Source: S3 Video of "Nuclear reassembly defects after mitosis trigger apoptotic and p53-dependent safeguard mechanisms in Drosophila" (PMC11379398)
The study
The authors use Drosophila cells in culture and developing wing discs to study how the nucleus is rebuilt after mitosis. They deplete proteins by RNAi, including Ankle2, BAF and Lamin, and test what happens to cells and tissue.

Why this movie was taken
It is the control for a live comparison with Ankle2 RNAi cells. Cultured D-Mel (d.mel-2) cells express Lamin-GFP (green, the nuclear lamina protein Lamin) and H2A-RFP (magenta, histone, marks chromosomes/DNA). They received control RNAi; the paper's non-target control is double-stranded RNA against a bacterial kanamycin resistance gene. Live imaging was by spinning-disk confocal. Single panel, several cells in view; the caption refers to one cell in mitosis. The printed clock, read as h:min:s, runs from -02:12:00 to 01:06:00 over 67 frames, about 3 min apart; time 0 is anaphase onset. Scale bar 5 µm.

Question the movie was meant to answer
In a control cell, where is Lamin-GFP relative to the chromosomes before, during and after mitosis, and how does its level at the nuclei change over time?

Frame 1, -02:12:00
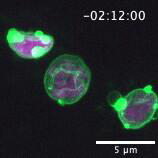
Three interphase D-Mel nuclei are in view, each bounded by the lamina, a meshwork of B-type Lamin filaments that lines the inner nuclear membrane and helps tether chromatin to it. Lamin-GFP marks that layer and H2A-RFP the chromatin inside; the cytoplasm is essentially unlabelled. From other work, mitotic kinases such as Cdk1 phosphorylate Lamin and disassemble the meshwork, and phosphorylation also releases BAF, which links DNA to envelope proteins, from chromatin. After anaphase, phosphatases reverse this, so BAF and then Lamin can rebuild a nucleus around each chromosome set. This control shows the normal course, against which Ankle2 depletion can be judged.

About two hours before anaphase, the central nucleus has a continuous, thin Lamin rim around diffuse, uncondensed H2A, so its envelope is intact. Lamin strands also cross its interior, probably folds or invaginations of the envelope, which excess Lamin can promote. The neighbours carry dense Lamin-GFP masses, most massively in the compact nucleus, where they crowd the chromatin into the remaining space. These are probably aggregates or stacked membrane from overexpression, as expression clearly differs between cells, though poor health of that compact cell is possible. The central nucleus, with the most modest Lamin load, is a plausible candidate to divide, but nothing yet shows mitotic entry.

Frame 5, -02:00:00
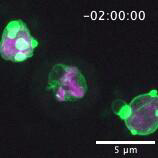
The central cell is entering mitosis. Its diffuse H2A gathers into thick, dense clumps from about -02:06 onward, as expected when condensin compacts chromosomes under rising Cdk1 activity. The chromatin has pulled away from one side of the nucleus, leaving envelope with little or no H2A beneath it, which fits loss of BAF- and Lamin-based tethers, though BAF is not imaged here.

The lamina is being dismantled while the nucleus collapses. The nucleus shrinks from about 4.3 to 3.5 µm across and buckles; its internal Lamin strands crumple into a dense mesh rather than fading away, and a tangle forms at an indentation, while the rim becomes faint and partly interrupted. Total nuclear Lamin-GFP has fallen by roughly 40%, and a haze outside the nucleus, detectable from about -02:03, is stronger now, so released subunits are entering the cytoplasm. In Drosophila embryos the mitotic envelope is fenestrated at the spindle poles (PMC10353892), so centrosomal microtubules may be pushing in at the indentation. Anaphase is still two hours away, suggesting a prolonged mitosis.

The neighbouring nuclei stay in interphase; the compact one rolls and deforms, but keeps its aggregates and rim.

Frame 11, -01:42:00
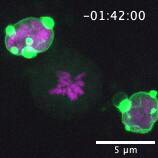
The central cell has completed lamina disassembly and is in prometaphase. The Lamin rim had largely collapsed by -01:57, leaving patches at the indentation and beside the chromosomes. These faded by about -01:51 into a weak, even haze through the rounded cell. This fits phosphorylated Lamin spreading as soluble subunits through a much larger volume, rather than being destroyed, though the movie cannot exclude some degradation. Chromosomes now carry no Lamin-GFP coat. The neighbours keep bright rims and aggregates, so bleaching is not the cause.

The H2A clumps resolve into distinct chromosome arms, which by -01:42 radiate from a common centre. Unlabelled spindle microtubules have probably gathered the centromeres while chromokinesins push arms outward. No aligned plate is visible, but an early, monopolar or end-on spindle could all look like this.

The formerly compact neighbour now presents a broad oval with its rim intact, so its earlier compactness was at least partly orientation or deformation, weakening the poor-health reading.

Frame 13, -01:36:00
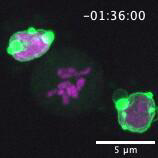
The mitotic cell is still in prometaphase, and its chromosomes are being redistributed, probably as spindle microtubules capture and pull on kinetochores. The single rosette first loosens, at -01:39, and by -01:36 the H2A-marked chromosomes form a smaller group and a larger cluster, with a chromatin-free gap between them. This is not anaphase: the groups are unequal and irregular, and the clock puts segregation 96 minutes away. The gap could be where the unlabelled spindle lies, with chromosomes arranged around it, or the groups could be attached toward different poles. Losing the common centre makes a lasting monopolar array less likely. Unaligned chromosomes would normally keep the spindle checkpoint active and delay anaphase.

Lamin-GFP remains a weak, even haze with no enrichment on the chromosomes, including those now well separated. Exposed chromatin alone therefore does not recruit Lamin while mitotic phosphorylation presumably persists.

The neighbour that changed outline before narrows and broadens again within minutes, keeping its rim and aggregates, which further supports tumbling and deformation of an intact interphase nucleus.

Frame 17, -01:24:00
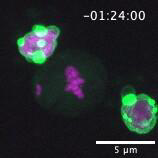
Most chromosomes in the mitotic cell have congressed into one compact, plate-like band, about 2.9 µm long and 1.6 µm wide, so a bipolar spindle is now likely. At -01:30 chromosomes were still strewn toward one side. By -01:27 they had drawn close to the main mass, and by -01:24 they had merged into it, probably through kinesin-driven congression and attachment to both poles.

One H2A-marked chromosome, or a small group, appears near the opposite cell edge at -01:30 and stays there, so the cell is still in prometaphase however tidy the band looks. The outlier's position off the band's face suggests it is held near a spindle pole, perhaps pulled there by dynein or attached to one pole only, although it may have moved in from another focal plane. Its unaligned state could keep the checkpoint active and help explain the long wait before anaphase.

Lamin-GFP remains a dispersed haze. Even the isolated chromosome gains no coat, so distance from the main chromosome mass does not trigger lamina assembly. The tumbling neighbour's aggregates come into different views, while its rim persists.

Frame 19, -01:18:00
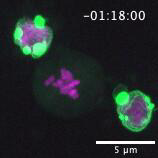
The outlying chromosome, or small group, is congressing, and the gap to the main group closes from both sides. At -01:21 it has edged only slightly away from the cell edge, yet the gap has halved to about 1 µm because the main group has shifted and spread toward it. By -01:18 the outlier has moved a further 0.8 µm or so inward and lies against the main mass. A kinetochore held near one pole probably slid along spindle microtubules, perhaps carried by a CENP-E-type kinesin, or gained attachment to the opposite pole. Its steady approach makes a detached fragment less likely.

Meanwhile the main group loosens from about 1.6 to 2 µm wide, and individual arms splay out from what was a compact band, so the plate is not yet stable and the cell is still in prometaphase. Attachments are probably still being corrected, for example by Aurora B, although spindle rotation could also change the view. Either fits a checkpoint still delaying anaphase.

Lamin-GFP remains an even haze without coating any chromosome, while the tumbling interphase neighbour retains its rim and aggregates.

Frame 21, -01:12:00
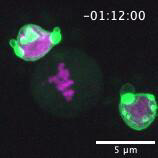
The mitotic cell has gathered the late chromosome into the main group and is again drawing its chromosomes toward a plate. By -01:15 the latecomer can no longer be told apart from the group, which supports congression rather than a detached fragment. By -01:12 the H2A mass is a longer, narrower band, about 3 µm from end to end, as expected if kinetochores are being balanced between two poles. One short piece still juts from its flank, perhaps the latecomer or a trailing arm, so alignment is incomplete. A faint speck also lies just off this flank at -01:15 and -01:12, too dim to assign to either marker. With anaphase 72 minutes off, the checkpoint is probably still unsatisfied.

Lamin-GFP stays a weak, even haze, so bringing chromosomes together does not recruit it either.

The tumbling neighbour clearly shows small, hollow, Lamin-rimmed buds beside its aggregates, without visible H2A. Similar buds have come into view on it since about -02:09, and the other interphase nucleus has carried a larger, fainter one since the start, so these are lasting structures rather than new growth. They are probably envelope blebs: in other cells, excess lamin can drive surplus nuclear membrane.

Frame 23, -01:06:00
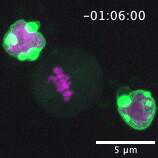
The mitotic cell keeps its chromosomes gathered and tightens them into a plate-like band, probably because more kinetochores are now balanced between the two poles. By -01:09 the H2A-marked arms that had stuck out along the flanks have drawn in and the gaps between chromosomes have narrowed. By -01:06 the band holds nearly the same axis and length, about 3 µm, which suggests a steadier bipolar spindle than when the earlier band splayed open within minutes. A short piece still juts from the flank, either a trailing arm or an imperfectly aligned chromosome. The checkpoint itself cannot be seen, so this is late prometaphase or early metaphase.

Lamin-GFP remains an even haze, so compacting the chromosomes does not recruit it.

The tumbling neighbour now presents a lobed outline with its aggregates spaced around the rim. The mass that seemed to fill its interior was therefore probably an envelope-attached aggregate seen partly face-on, indenting the chromatin from the periphery.

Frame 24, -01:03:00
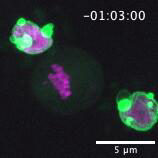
The mitotic cell holds its plate-like band without completing alignment. The H2A band keeps the same axis and its length of about 3 µm, so opposing pulls on the kinetochores are probably balanced along a stable bipolar spindle. The piece jutting from the flank is now a blunter lobe, broadening the band there. The faint speck off this flank, seen at -01:15, -01:12 and -01:09 but not at -01:06, is back beside the lobe and brighter. Its repeated appearance on one side makes a passing flicker unlikely: it could be a chromosome tip or one of Drosophila's tiny fourth chromosomes, which often sit off the plate, but it is too dim to exclude a Lamin speck. With anaphase 63 minutes away, the checkpoint is probably still active.

Lamin-GFP remains an even haze, with no coat on the band.

The tumbling neighbour turns again within three minutes. Its largest aggregate now runs from the rim deep into the chromatin, while another bulges outward, supporting the view that these masses are envelope-attached and can deform the nucleus in both directions. Its rim still encloses the chromatin.

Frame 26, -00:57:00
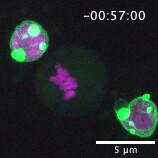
The mitotic cell still hasn't brought its chromosomes into a settled plate, 57 minutes before anaphase. The H2A band keeps its axis and length of about 3 µm, so the bipolar spindle is probably holding steady, but the chromosomes within it are still shifting. By -01:00 the blunt flank lobe has become a distinct finger, which remains, and by -00:57 a notch partly sets off the chromosomes at one end. Spindle pulling and attachment correction could do this, as could arms swinging while their centromeres stay aligned. The speck that kept reappearing off this flank is missing in both later frames, so it has either joined the band or left the focal plane.

Lamin-GFP remains an even haze with no chromosome coat, as expected if mitotic phosphorylation persists.

The tumbling neighbour becomes small and angular at -01:00, its aggregates jutting outward, then broad and round by -00:57. Such rapid, reversible change in an enclosed nucleus fits turning plus cytoskeletal deformation, not envelope breakdown. The other nucleus keeps its rim and its bleb.

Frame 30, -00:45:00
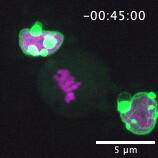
The mitotic cell keeps its bipolar arrangement but is still adjusting individual chromosomes. The H2A band holds its axis and its length of about 3 µm, while the finger on one flank shortens by -00:54 and has drawn in by -00:48. A projection then stands out on the opposite flank and persists, and a narrow neck sets off the end group more clearly by -00:45. Because the projections change sides, pulls toward both poles are probably still being balanced as kinetochores oscillate or correct attachments, although swinging arms or a turning spindle could look similar. This remains prometaphase or an unsettled metaphase, with the checkpoint probably still active.

Lamin-GFP stays an even haze, without coating the newly exposed chromosomes.

The tumbling neighbour stretches, then flattens beside the mitotic cell with its rim intact. Its hollow, H2A-free buds sit on the outer faces of dense aggregates, as in the other nucleus, so both probably arise from the same Lamin-driven membrane overgrowth.

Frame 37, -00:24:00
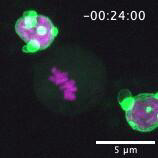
The mitotic cell pulls an outlying chromosome back into a metaphase-like plate, but the plate does not settle. The chromosome projecting from the flank stretches further out at -00:42, then has drawn back by -00:39, and by -00:36 the H2A band is about 1.5 µm wide, as narrow and tidy as at -01:09. That fits a kinetochore regaining balanced attachment, though an arm swinging back into line would look the same. From -00:33 a narrow waist appears, and from -00:30 the band tilts and its halves lie offset across it. Modest spindle rotation and uneven chromosome oscillation could explain this; it is not segregation, since the halves lie along the plate rather than across it.

A faint speck again lies off the other flank from -00:39 to -00:33, 1 µm or more from the band, then disappears. It recalls the earlier one, so a tiny fourth chromosome near one pole is possible, but it is too dim to identify. The checkpoint may still be unsatisfied 24 minutes before anaphase.

Lamin-GFP stays an even haze filling the rounded cell, so even near-complete alignment brings no chromosome coat. The neighbour keeps tumbling with its rim intact; its hollow buds repeatedly reappear on the aggregates' outer faces, supporting their shared origin.

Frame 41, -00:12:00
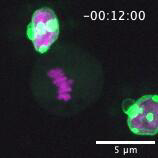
The mitotic cell is holding its chromosomes in a metaphase-like plate and making only small, short-lived corrections. An H2A-marked arm sticks out from one flank at -00:21, another from the opposite flank at -00:18, and by -00:15 both have drawn in. The waist has also largely closed, making the band more continuous. A small nub remains at -00:12. Excursions toward both sides fit kinetochores oscillating between two poles, although swinging arms could look similar. No chromosome now lies far from the plate, so the remaining delay may reflect one or a few imperfect attachments, or checkpoint silencing and cyclin B destruction already under way; neither is visible here.

Lamin-GFP is still an even haze without a chromosome coat 12 minutes before anaphase, so alignment alone does not start lamina assembly.

The tumbling neighbour shifts, turns and elongates, but its Lamin rim still encloses its chromatin.

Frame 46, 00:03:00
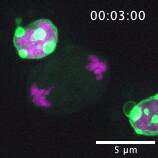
The mitotic cell has entered anaphase: sister chromatids have separated and are being carried to opposite poles. By -00:03 the plate is compact, with its flank projections largely drawn in. At 00:00 it has split lengthwise into two parallel H2A bands about 1.5 µm apart, and by 00:03 their centres are over 5 µm apart. This implies that the checkpoint was satisfied and the APC/C triggered cohesin cleavage and cyclin B destruction. Shortening kinetochore fibres probably pull the sets poleward, with arms trailing inward, especially in one set. The cell also lengthens along this axis, fitting spindle elongation as well. No thick chromatin bridge links the sets, and no furrow is evident.

Lamin-GFP remains a weak haze without coating either set. Separation therefore precedes visible lamina assembly, probably because phosphatases have not yet reversed enough mitotic phosphorylation, although BAF could already be binding unseen.

The tumbling neighbour presents a broader face, its rim intact.

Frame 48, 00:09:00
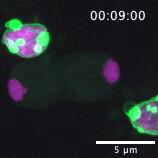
The daughter chromosome sets are finishing their poleward journey and fusing into compact masses, as expected in late anaphase to early telophase. Their separation grows from about 5.4 µm to 7.4 µm by 00:06, then only to about 8 µm by 00:09, leaving each set near an end of the cell. The cell lengthens along the same axis, so spindle elongation probably drives much of this later movement. A shallow indentation at mid-cell could be the start of an actomyosin furrow.

The ragged H2A arms draw into smooth ovals, one set by 00:06 and the other by 00:09, apart from a small inward-facing nub. In human cells, BAF cross-links neighbouring chromosomes after anaphase, helping one envelope enclose them all; something similar may be happening here unseen.

Lamin-GFP remains a haze with no rim on either set, so chromosome clustering precedes visible lamina assembly. The neighbour's rim persists as it shifts and turns, so Lamin-GFP remains readily detectable.

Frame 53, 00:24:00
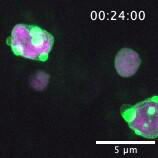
The two chromosome masses are rebuilding nuclei and concentrating Lamin in them. Lamin-GFP first rises over both smoothed H2A masses at 00:12, faintly and about equally, when they are already brighter than the cytoplasm. It then climbs steadily, faster in the daughter nucleus farther from the tumbling neighbour. The cytoplasmic haze holds until 00:15 and falls to about half by 00:21, with the neighbours still bright, so dispersed mitotic Lamin is probably being reused rather than simply bleaching.

Lamin-GFP spreads across each nucleus, with at most a faint edge. This fits dephosphorylated Lamin entering through new nuclear pores before most of it polymerises at the envelope, though Lamin on the nuclear surface above and below focus could contribute. The nuclei round up and H2A becomes paler; the leading one grows from about 1.5 × 2.3 to 2.2 × 2.5 µm, as expected for decondensation and import into a sealed envelope. A dark H2A-poor spot in the other at 00:21 may be a reforming nucleolus. That nucleus looks smaller and blurred at 00:24, probably from leaving focus.

The mid-cell indentation has not visibly deepened by 00:12, and haze still fills the space between the nuclei as they draw from 8 to 7 µm apart at 00:15. The fading haze then hides the outline, so completed cytokinesis cannot be judged.

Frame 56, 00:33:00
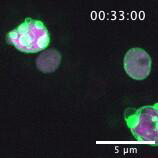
The leading daughter nucleus is now building a recognisable lamina. Lamin-GFP first forms a faint, uneven edge with a brighter spot at 00:27, then by 00:33 a thin, nearly continuous rim, while plenty remains in the interior. The interior signal came first, which supports import through nuclear pores followed by gradual polymerisation beneath the inner membrane. The nucleus grows slightly, to about 2.3 × 2.7 µm, and its H2A becomes paler and more even, as expected from continuing import and decondensation. A spot poor in both markers emerges by 00:30 and sharpens, probably a nucleolus reforming as rRNA transcription resumes.

The sister regains a round outline about 2.1 µm across, so its earlier small size was probably mostly focus. It carries diffuse Lamin-GFP but no distinct rim, so it may be slower or still off its mid-plane. It now lies against the tumbling neighbour's nucleus, yet their Lamin levels remain very different, as expected for nuclei in separate cells.

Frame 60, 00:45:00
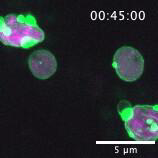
Both daughter nuclei are still growing, but the leading one has nearly stopped gaining Lamin. Its total Lamin-GFP levels off from about 00:39, while the rim stays brighter than the interior and the interior thins slightly as the nucleus reaches about 2.6 × 3.0 µm. Import may now only keep pace with a nearly exhausted cytoplasmic pool, while more Lamin polymerises beneath the inner membrane. The sister expands from about 2.1 to 2.5 µm across and is still gaining Lamin until about 00:42, when it shows a faint, broad Lamin-enriched edge. It is rebuilding its lamina too, probably with a delay, though a shift in focus could contribute. Both retain diffuse Lamin-GFP inside, so polymerisation looks incomplete.

In the leading nucleus, rim Lamin thickens along one side by 00:39, and by 00:42 a compact deposit protrudes there and persists. This may be an early, much smaller version of the neighbours' envelope-attached aggregates, formed where Lamin locally exceeds what the rim can hold. The sister shows a tiny internal Lamin dot at 00:42 and 00:45, perhaps an envelope fold or a small aggregate. The leader's probable nucleolus persists but is less distinct by 00:45, perhaps from turning.

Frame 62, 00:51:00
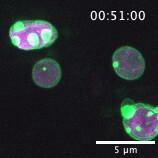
The daughter nuclei have mostly stopped expanding, and the clearest change is Lamin collecting into focal deposits. The sister's internal dot brightens and enlarges by 00:48 and persists at 00:51. That suggests imported Lamin is adding to an aggregate or envelope fold, although a dot moving into focus would also brighten. H2A is sparse around it, so it may displace chromatin or lie near a reforming nucleolus. The sister's rim becomes more distinct by 00:51 as its interior dims, fitting continued polymerisation at the envelope, while its diameter edges up from 2.5 to about 2.6 µm.

The leading nucleus stays near 2.7 × 2.9 µm and keeps its rim and some interior Lamin. Its deposit, outside the outline at 00:45, lies just inside the rim by 00:51, so it is best read as a rim-attached aggregate seen from changing angles rather than a fixed outward bud. The tumbling neighbour likewise goes from angular with bulging aggregates to a smooth oval with them set inward.

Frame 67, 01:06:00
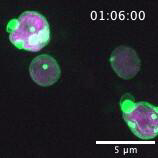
The daughter nuclei have reached an early interphase-like state, each enclosing pale, decondensed H2A within a Lamin rim. The sister has stopped growing, holding near 2.7 µm across, and its Lamin level is steady. Its internal deposit enlarges gradually from under 0.3 to about 0.4 µm while the rim stays sharp, so real accumulation is now more likely than a dot drifting into focus. Excess Lamin probably keeps joining this aggregate or envelope fold; whether it connects to the envelope above or below is unresolved. Diffuse Lamin remains inside, so not all of it has assembled at the rim.

The leader's deposit alternates between protruding and inset, supporting a rim-attached structure. Its Lamin and H2A dim together in two steps, at 00:54 and again at 01:06, while the sister stays steady, so this is probably the nucleus leaving focus rather than lamina loss.

Overall, the control cell disperses Lamin before alignment, leaves separating chromosomes uncoated, concentrates Lamin in daughter nuclei from about 12 minutes after anaphase onset, and then rebuilds the rim. The neighbours keep their rims and aggregates throughout.

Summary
The lamina is a Lamin meshwork beneath the inner nuclear membrane, taken apart and rebuilt at each division, presumably through mitotic phosphorylation and its reversal. At -02:12 the central cell has a Lamin rim around uncondensed chromatin. From about -02:06 its chromosomes condense and the nucleus buckles and shrinks; by -01:51 Lamin has dispersed into a weak haze through the cell. Chromosomes scatter, congress and correct their positions for well over an hour, reaching a fairly steady plate by about -00:12. Sister chromatids separate at 00:00, stand about 8 µm apart by 00:09, and cluster into smooth masses. Lamin-GFP first rises over both masses at 00:12 and climbs while the haze fades between 00:15 and 00:27, suggesting reuse of the dispersed pool. The nuclei grow and their H2A pales, fitting import and decondensation. A thin rim forms by 00:30–00:33 in one daughter nucleus and about 00:42 in the other. Two interphase neighbours keep their rims and aggregates throughout. A shallow waist appears by 00:09, but completed cytokinesis could not be followed.

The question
Before mitosis, Lamin-GFP encloses the chromatin as a rim with internal strands (-02:12). During mitosis it is dispersed and does not visibly coat chromosomes, whether scattered, aligned or separating (about -01:51 to 00:09; clear at -01:18, -00:45 and 00:09). Afterwards it is detected over both chromosome masses at 00:12, fills the nuclei, and gains a distinct edge from 00:27–00:33, with rims and bright foci by 01:06. The level in the leading nucleus climbs about sevenfold from 00:12 to 00:39 and then levels off; the sister rises more slowly and is steady from about 00:51. At that time the two together hold roughly 85–90% of the signal seen in the mother nucleus at -02:12. These figures come from displayed brightness and the optical section shown, with focus shifts, so they are approximate. Lengths rely on the printed bar: this mitotic cell measures about 6 µm, whereas the study's GFP-BAF control measures nearly 11 µm by its own bar. One cell cannot show variability.

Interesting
1. Mitosis is long: about two hours pass between envelope breakdown and anaphase, with repeated realignment. The study's GFP-BAF control cell takes about 35 minutes, so this is not a general feature of its controls. A sustained spindle checkpoint is likely; Lamin overexpression or light stress could contribute. I am sure of the delay, not its cause. Test: time untagged or low-expressing cells at lower light dose, with a kinetochore Mad2 reporter and with Mps1 inhibition.

2. Lamin fills the daughter nuclei before a clear rim appears, suggesting import precedes most polymerisation. Moderately sure, since Lamin above and below focus could contribute. Test: z-stacks with an import reporter and nucleoporin marker, FRAP of interior versus rim, and blocking import after anaphase.

3. Lamin foci form in both daughter nuclei within about 45 minutes, although mitosis dissolved the mother's rim spots and tangle. They may be early versions of the neighbours' aggregates, where Lamin exceeds rim capacity. The foci are clear; their origin is uncertain. Test: vary Lamin-GFP dose, compare endogenously tagged Lamin, and use electron microscopy to distinguish aggregates from stacked membrane.

